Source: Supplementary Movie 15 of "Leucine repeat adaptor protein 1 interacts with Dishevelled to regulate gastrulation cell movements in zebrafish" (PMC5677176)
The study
The authors make zebrafish embryos lacking both maternal and zygotic Lurap1, an adaptor protein (MZlurap1 mutants), and test what Lurap1 does in gastrulation cell movements and whether it works with Dishevelled (Dvl) and the kinase JNK in Wnt/PCP signalling.

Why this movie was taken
It is one of a series comparing single labelled notochord cells across genotypes and treatments. Here MZlurap1 embryos received low doses of dvl2 and dvl3a morpholinos (1 and 2.5 ng per embryo) to lower Dvl levels. Labelled donor cells were transplanted at sphere stage into an unlabelled host of the same genotype and treatment, then filmed live at about 90% epiboly. Green is membrane GFP (cell outline and protrusions); red is Histone2B-RFP (nucleus). Single panel; anterior should be at the top, as in the related movies. Frames in the study were taken every 15 or 30 s for 15 or 30 min; which applies here is not stated. No clock or scale bar.

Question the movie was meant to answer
When Dvl is reduced in a notochord cell lacking Lurap1, what are its shape and orientation, and what protrusions does it make, and where?

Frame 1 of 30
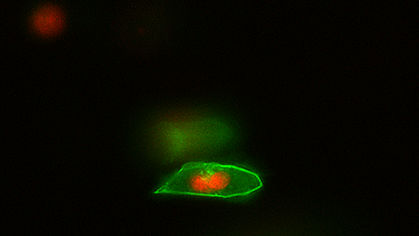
This cell belongs to the chordamesoderm, the future notochord, where cells normally elongate across the midline and intercalate mediolaterally, narrowing the tissue while lengthening it head to tail. In other work, Wnt/PCP signalling through Dvl aligns the cells and biases where they protrude; zebrafish lacking Dvl2 and Dvl3a have rounded midline cells (PMC6095615). Cells lacking Lurap1 with unaltered Dvl are also compact in the companion movie, with filopodia in many directions. This movie therefore tests whether partly lowering Dvl restores alignment and protrusion control. Its unlabelled host neighbours share the defect, so sharp membrane-GFP extensions along its borders belong to this cell.

At the start the cell is clearly elongated, 2.7 times longer than wide, and lies nearly mediolaterally if anterior is up. That is close to the wild-type cell of the series and unlike the compact mutant cells. Its two ends differ: one draws out into a sharp tip, while the other is blunt and angular, probably fitted against unseen neighbours. The anterior edge carries a low, fainter bulge that could be a small lamella or bleb; one frame cannot say. The H2B-labelled nucleus is uncondensed, so the cell is in interphase, and it is indented around GFP-positive puncta, probably Golgi or endosomal membrane. A second donor cell lies anteriorly, out of focus, and may contribute haze there. Protrusion dynamics remain to be seen.

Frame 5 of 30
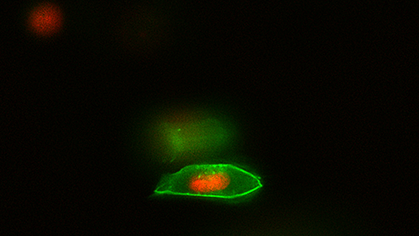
Both mediolateral ends of the cell are now remodelling, while its long axis holds and its body barely shifts, so this is exploration at the poles without net migration. At the sharp end, a faint membrane sheet appears beside the tip on its anterior side. The older border behind it then fades and cytoplasm occupies the space, leaving a broader end. A lamella driven by actin would do this, but so would a bleb, in which pressure lifts membrane off the cortex; slight focal drift could add to it. The opposite end rounds briefly, then grows tiny spikes at its corners and is drawn to a point, probably by short actin-based protrusions gripping neighbours.

The anterior bulge has merged into a smooth border, so it was transient, though its type stays unresolved. The GFP-positive vesicles spread toward that edge as the nuclear indentation becomes shallower, which fits their pressing on the nucleus. So far the clear protrusions lie at the mediolateral ends, unlike the Lurap1-lacking cells with unaltered Dvl in the companion movie, which protrude from many sides.

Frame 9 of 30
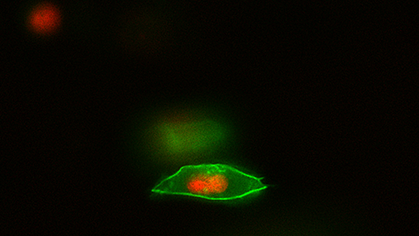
The cell is lengthening along its mediolateral axis by advancing both ends, and the blunter end now leads. There, one corner puts out a short spike that becomes a fine filopodium within a frame or so. The cell margin then moves into its base, making a pointed tip, while the filopodium fades by retracting or leaving focus. The neighbouring corner meanwhile grows a second, forked spike. Actin bundles probably probe between the unlabelled neighbours first, with broader membrane advance following, perhaps helped by adhesion and pull at the tip.

At the opposite end, the new margin strengthens into a straight, tapered border and the old one fades to faint traces inside. This lack of rounding makes a bleb less likely there, though it does not exclude one. The nucleus and flanks barely move, so this is mainly extension of the ends, not migration. Clear protrusions remain confined to the mediolateral ends, as in the wild-type cell of the series, which fits lowered Dvl having restored that bias in a cell lacking Lurap1.

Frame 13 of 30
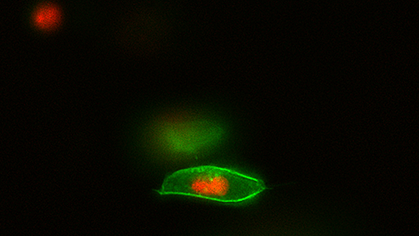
The cell now retracts its formerly sharp end while probing outward from the other, so the lengthening of the last interval partly reverses. As the sharp end withdraws and becomes blunt, it leaves a thin membrane strand whose far tip stays nearly fixed. This looks like a retraction fibre, probably still anchored to a neighbour while actomyosin pulls the cell body back. The anterior flank there rounds outward, consistent with displaced cytoplasm filling it, and the nucleus shortens slightly on that side, with its notch around the GFP-positive vesicles deepening again.

At the opposite end, the two corners merge into one apex bearing a filopodium, which reaches over a quarter of the cell's length by the current frame. The margin first slips back, then advances as a fainter rounded cap, either a small lamella or a bleb. Clear activity still lies at the mediolateral ends, but the cell's extension is not being held stably.

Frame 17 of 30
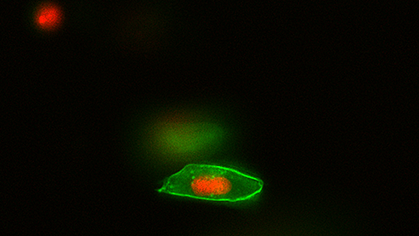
The cell is withdrawing its long filopodium and consolidating the margin beneath it, so this round of probing ends without net lengthening. The filopodium persists as the rounded cap fills out around its base, then shortens over successive frames and is almost gone by the current one, probably through actin disassembly and rearward flow, though a tip leaving focus could add to this. The cap's faint membrane strengthens into a border continuous with the flanks, then slips back slightly and blunts. A small lamella or a bleb still fits, since membrane GFP does not report the actin cortex.

At the opposite end, the retraction fibre shortens to a stub while the anterior flank behind it flattens into a slope, leaving an angular shoulder and a tapered end again. GFP-positive vesicles disperse around the nucleus, which loses its notch and lengthens slightly, supporting local indentation by the vesicle cluster. Mediolateral alignment holds, with no clear flank protrusion.

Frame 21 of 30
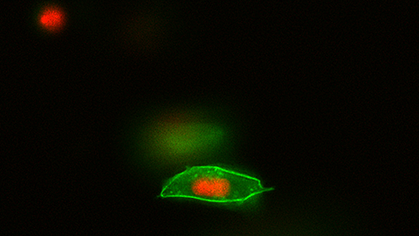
The cell starts a second round of probing from the end that had just withdrawn its filopodium, so protrusion there is repeated. The posterior corner of the blunt margin first grows a short spike, which lengthens over the next two frames into a thicker-based, tapered protrusion. Because its tip passes beyond the earlier margin, this is true outgrowth, probably driven by actin assembly, and not just a retraction fibre. The margin between it and the anterior corner draws inward, leaving a concave notch and adding to its apparent length. GFP-positive puncta appear near its base, perhaps vesicles delivering or recovering membrane, or simply moving into focus.

At the opposite end, the anterior slope fills out and the stub shrinks to a trace, leaving a smoother taper. A tiny nub now appears on the anterior shoulder, away from the poles, seen so far in one frame. The nucleus barely moves, and the dominant protrusion remains mediolateral, so this cell still differs from the multipolar Lurap1-lacking cells with unaltered Dvl.

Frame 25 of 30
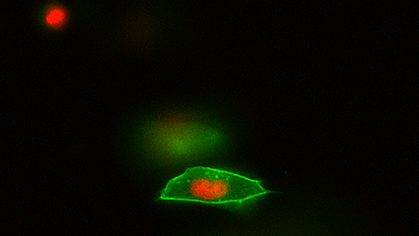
The cell is again converting a thin probe into a broader advance at its active mediolateral end. The new protrusion lengthens first, then its base fills as the margin moves outward, leaving a pointed apex with only a fine, faint filopodium beyond it. This repeats the earlier sequence, fitting actin-based probing followed by membrane advance. The anterior corner stays behind with a tiny spike, perhaps held by a neighbour.

At the opposite end, the stub briefly sharpens and then fades, while the anterior slope draws inward and becomes angular, so extension remains uneven. The anterior-shoulder nub persists over several frames. With another short spike on the posterior flank, it shows that minor protrusions are not strictly polar; either could be a neighbour contact. The posterior flank near the active end also carries a blurred membrane fringe outside its sharp border, so a protrusion at another depth is possible there. The largest protrusion in focus remains mediolateral, however.

The nucleus regains its notch as GFP-positive vesicles gather beside it, again consistent with local indentation, and it stays nearly in place.

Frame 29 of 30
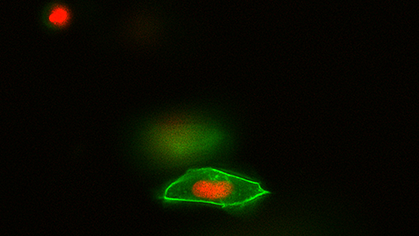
The cell draws back the filopodium at its more active mediolateral end without gaining length, though less completely than in the first round. The probe's base first thickens, then the fine distal part shortens until a compact, pointed apex with a short tip remains, probably as actin disassembly and rearward flow outpace assembly. The margin beneath does not advance further, so the broader advance I described stalls.

At the opposite end, the sharp corner rounds off but leaves a faint outer strand, fitting slight retraction from a point still attached to a neighbour. The nucleus shifts slightly toward the active end, but the other donor cells shift the same way, so this is mostly field or tissue drift, not migration.

The anterior-shoulder nub softens. On the posterior flank the spike is replaced by one nearer the nucleus, so non-polar contacts are also short-lived. Across the movie so far, this cell keeps the mediolateral elongation and mainly mediolateral protrusions seen in a wild-type cell and missing from Lurap1-lacking cells with unaltered Dvl, which fits rescue by lowering Dvl, although one cell cannot establish it.

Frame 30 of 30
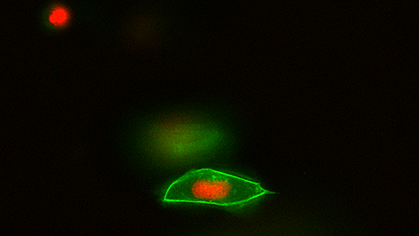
The cell sends its filopodium out again from the same mediolateral apex, so the withdrawal was only a pause in probing from this site. The fine process now reaches about a tenth of the cell's length beyond the bright apex, while the margin at its base has not advanced. Renewed actin polymerisation at a persistent site is the likely cause, though in a single frame a thin tip returning to focus could look the same.

The competing contacts fade: the posterior-flank spike shrinks to a slight thickening, the anterior shoulder smooths, and the outer strand at the opposite end is almost gone, leaving a sharp corner. The nucleus stays in place.

The movie closes with the cell still mediolaterally elongated, 2.7 times longer than wide, and its main protrusion at one mediolateral end, with only small, brief flank spikes in focus. This is close to the wild-type pattern and fits lowered Dvl compensating for the loss of Lurap1. Whether the rescue is complete, and how often it happens, needs counts across many cells.

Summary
In the chordamesoderm, cells lying across the midline normally pull between their neighbours, narrowing the tissue and lengthening it head to tail. Wnt/PCP signalling through Dvl orients this. In the companion movies a wild-type cell is elongated and bipolar (about 2.9 times longer than wide), whereas two Lurap1-lacking cells are compact (about 1.8 and 1.3) with filopodia on many sides. This Lurap1-lacking cell with lowered Dvl resembles the wild type: it stays mediolaterally elongated, 2.7 times longer than wide in both frame 1 and frame 30. One end repeatedly probes: spikes and a filopodium by frame 9, a long filopodium around frame 13 that is almost gone by frame 17, new outgrowth by frame 21, a pointed advance by 25, partial withdrawal by 29 and re-extension at 30. Actin assembly probably drives these. The opposite end extends until about frame 9, then mostly retracts, leaving strands probably anchored to neighbours. The cell lengthens by about 4% by frame 10 but does not keep the gain. Small flank spikes appear around frames 21 to 29. The frame interval is not stated; if it were 30 s, the sequence would last about 15 min.

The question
The movie answers this for one cell. The cell is elongated and nearly mediolateral, assuming anterior is up (frames 1 to 30). It makes thin filopodia and short spikes, with broader margin advances that could be lamellae or blebs. The largest protrusions come from one mediolateral end (frames 9, 13, 21, 25, 30); smaller ones appear on the anterior shoulder and posterior flank (21 to 29). Set against the multipolar Lurap1-lacking cells, this fits lowered Dvl restoring polarity. That would be expected if Lurap1 normally restrains Dvl, and the companion cell treated with dominant-negative JNK is also elongated (about 2.6). The dose probably matters, because losing Dvl2 and Dvl3a altogether rounds midline cells (PMC6095615). The movie alone cannot prove rescue: it has one cell, unmeasured knockdown and no actin marker, and some Lurap1-lacking cells may elongate anyway. A blurred membrane fringe on the posterior flank also leaves room for protrusion at another depth.

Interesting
1. Margin advance follows filopodia at one end (frames 5 to 9, 21 to 25), but stalls or slips back after others (13 to 17, 25 to 29). Filopodia might need stable adhesion before the cell can gain ground. Confidence is low to moderate. Image F-actin and cadherin together, and test whether tip adhesion predicts advance.

2. The nuclear notch comes and goes beside GFP-positive vesicles: present at frame 1, absent at 17, back at 25. Vesicles, perhaps centrosome-associated, may press on a soft nucleus. The association is fairly clear but the cause is uncertain, since nuclear rotation or focus could contribute. Use Golgi, centrosome and lamin markers in 3D, then depolymerise microtubules.

3. A distant anterior donor cell changes from a blur into a sharp, rounded cell between frames 1 and 30, while the notochord cell stays in focus. It also shifts sideways by about a tenth of this cell's length and ends about 7% farther away along the presumed head-to-tail axis. It is therefore moving in depth relative to this cell, perhaps in another layer, and its separation is not a measure of notochord extension. Confidence in the relative movement is fairly high, in its cause low. Track many nuclei in 3D across genotypes.

